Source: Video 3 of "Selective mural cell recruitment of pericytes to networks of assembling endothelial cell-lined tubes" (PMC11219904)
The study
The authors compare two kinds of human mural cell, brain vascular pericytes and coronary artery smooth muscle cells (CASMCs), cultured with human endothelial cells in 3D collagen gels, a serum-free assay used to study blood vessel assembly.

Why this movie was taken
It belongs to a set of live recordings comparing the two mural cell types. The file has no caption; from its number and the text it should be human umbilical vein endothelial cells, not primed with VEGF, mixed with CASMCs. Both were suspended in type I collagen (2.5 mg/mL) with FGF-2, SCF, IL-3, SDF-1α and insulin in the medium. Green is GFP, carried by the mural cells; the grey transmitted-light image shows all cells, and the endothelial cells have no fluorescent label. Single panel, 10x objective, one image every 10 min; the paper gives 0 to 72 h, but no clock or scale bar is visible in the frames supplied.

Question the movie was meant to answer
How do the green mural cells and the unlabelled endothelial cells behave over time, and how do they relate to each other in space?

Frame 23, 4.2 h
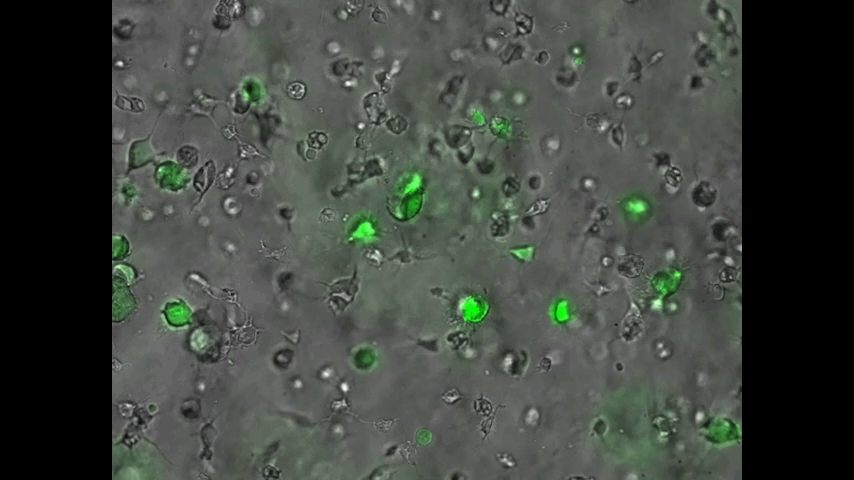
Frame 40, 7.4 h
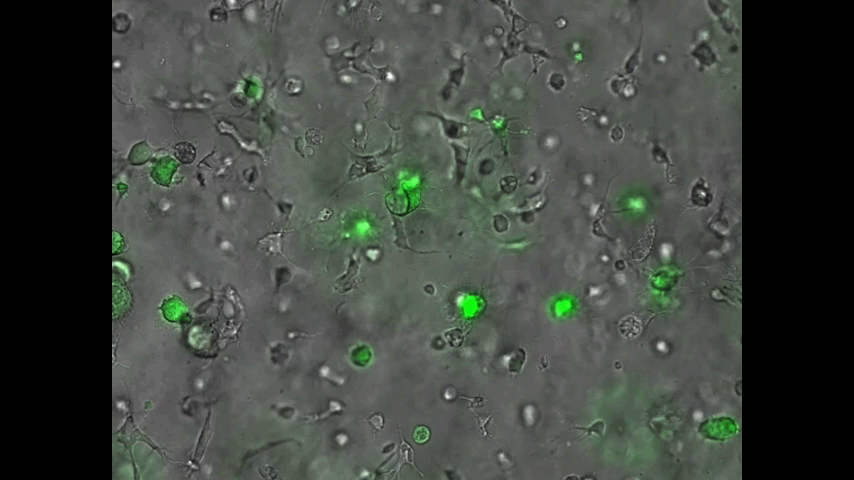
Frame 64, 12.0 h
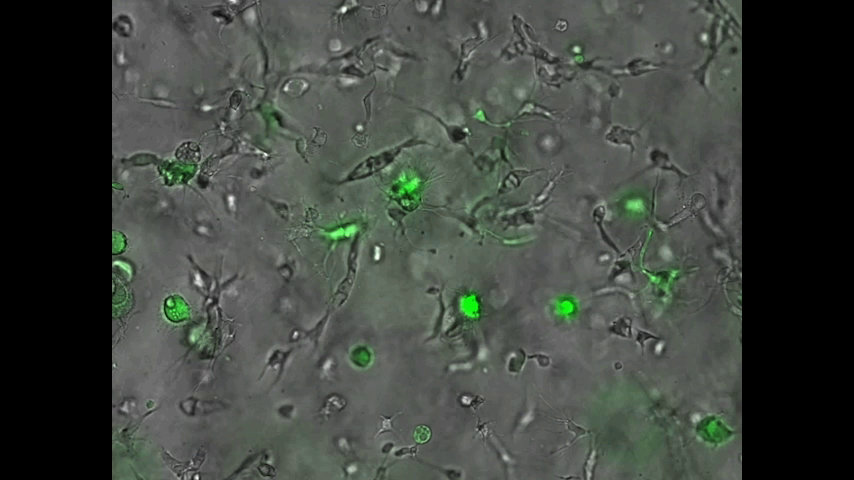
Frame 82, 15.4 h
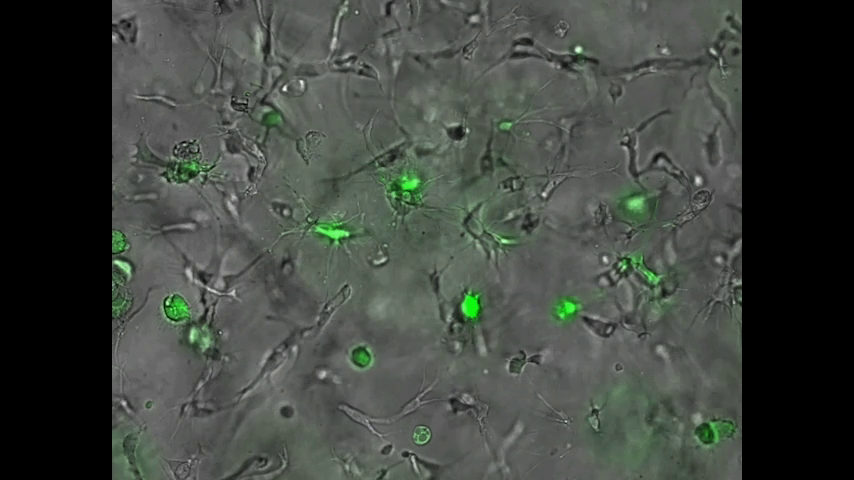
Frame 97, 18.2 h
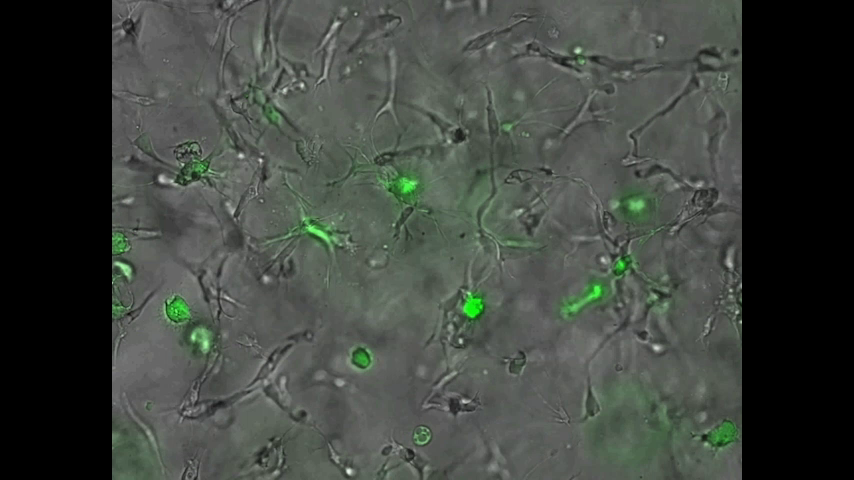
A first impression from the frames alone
One nearly stationary smooth muscle cell remains a hub while the surrounding network is rebuilt. Seen: this bright cell moves only about one cell diameter in 72 h. It already has an unlabelled neighbour just below it by 4 h. Cords reach it from above at 18-21 h, several converge at 32-38 h, the trunk re-forms onto it at 56-58 h, and a cord from the left joins at 67-68 h. Many junctions away from it are lost. Inference: an immobile mural cell may stabilise a network node by stiffening or aligning collagen, a role different from coating. Alternatively, its early endothelial neighbour or local gel structure fixed the site and the smooth muscle cell is incidental.

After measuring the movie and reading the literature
A stationary muscle cell keeps vessel cords attached
Over three days one barely moving smooth muscle cell stayed where blood-vessel cords met while other cords came and went, and its green body opened into a ring and then two pieces around unlabelled cells, but nothing in the movies shows that it holds the meeting point in place.

The tests that would show a smooth muscle cell holding a network junction together, ablation, collagen imaging and matched junction lifetimes, cannot be made from these movies. What can be checked is the description, and it holds for the one cell named.

Coronary smooth muscle cells in this assay are reported to move little and rarely join endothelial tubes. The central green cell shifts 28 px in 72 h, about its own diameter, part of it settling shared with an inert body. An unlabelled neighbour lies below it from the start. Cords touch it from above by 18-21 h, several converge by 27-38 h, the upper trunk thins at 54 h and is back at 56-58 h, and a left cord joins at about 67 h.

Something was missed. Between 27 and 41 h the solid green body opens into a cup, then a ring around unlabelled material, then two green pieces beside a clear oval from which cords run. Total green stays roughly constant, so this is rearrangement rather than fading. An endothelial structure growing through or between smooth muscle material is the simplest reading, but the endothelium is unlabelled and the green body may have been a doublet. This was seen in one cell.

Is the cell special? By eye, 4 of 11 in-focus smooth muscle sites in two movies kept cords for most of the later period: three of five in this movie and one of six in Video 4. About 1 of 13 unlabelled junctions was retained throughout, and about 3 of 13 were present at 72 h. That leans toward the first reader, but sites were unmatched and the scoring unblinded. Against it, most smooth muscle sites keep no cords, a stationary inert body gains none, unlabelled junctions can re-form, the automated hub score put the cell near the median after 40 h (a score that failed its own control), and inert bodies nearby kept their spacing to within about 3%, giving no sign of broad gel compaction.

The paper reports immobility, and its Figure 4D shows smooth muscle clumps on endothelial convergence areas at 120 h without comment. The nearest other paper opened, PMC2688382, reports contact-dependent smooth muscle support of networks. What remains unreported, as far as a limited search shows, is the time course at this one site.

Commitment: the observation is real; chance proximity with adhesion is the most likely cause (about 60%); mechanical anchoring is possible (about 15%) and untested.

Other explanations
(1) C mechanically anchors the node by stiffening or aligning collagen: about 15%. FOR: fine spikes, so it is adhesive; repeated convergence; the unmatched counts. AGAINST: three inert bodies about 70-140 px from C kept their mutual spacing to within about 3% over 22-72 h (155 to 157, 120 to 117, 99 to 100 px), so no broad gel compaction is seen. One body's last template match is poor (0.19). Local alignment is untested.
(2) C attracts or supports endothelial cells by contact or secreted factors: about 15%. FOR: cords arrive repeatedly; texture energy around C is at the 53rd-77th percentile of the field after 14 h, A 56th-93rd. AGAINST: C's rank is only modest, and choosing in-focus cells raises it; no signal is imaged; most CASMC sites keep no cords.
(3) Projection or focus drift joins separate structures: about 10%. FOR: one widefield plane, cords pass in and out of focus. AGAINST: in-focus contacts, and GFP rearranging around the oval.

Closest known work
Nearest opened: PMC11219904 (source): same cells and assay, reports immobility and poor recruitment, and Fig. 4D shows clumps on convergence areas. What is left as new is only the time course at one site: cords returning to an immobile CASMC and its green body opening into a ring and two pieces. PMC2688382 (opened by keyword): HUVEC networks form with vascular smooth muscle cells when contact is allowed, with lumens at branch points; a related support effect, but a different coculture and no single mural cell followed at a node in the passages returned. PMC13232473 (preprint, opened by keyword): smooth muscle cells differ in support of HUVEC networks; no node tracking in those passages. Not opened, abstract openings only: PMC4133044, cell-matrix mechanics in endothelial networks, no mural cells; PMC7921774, pericytes over endothelial cell-cell junctions, a different sense of junction.

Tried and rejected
Automated radial-convergence map: C's mean rank over 18-72 h exceeded 83% of field positions, but at least 12 other peaks ranked higher, and its hub score in 40-72 h was only at the 51st-56th percentile, which goes against a special hub. The map also responded to straight cords and missed visible multi-arm nodes, so it failed its positive control and counts neither way. Two green tracks merged onto one body (458 and 566), so they are not used. Junction scoring by eye is small, unblinded, unmatched, and includes edge and out-of-focus sites. A last literature search on mural cover at branch points did not run because the call limit was reached.

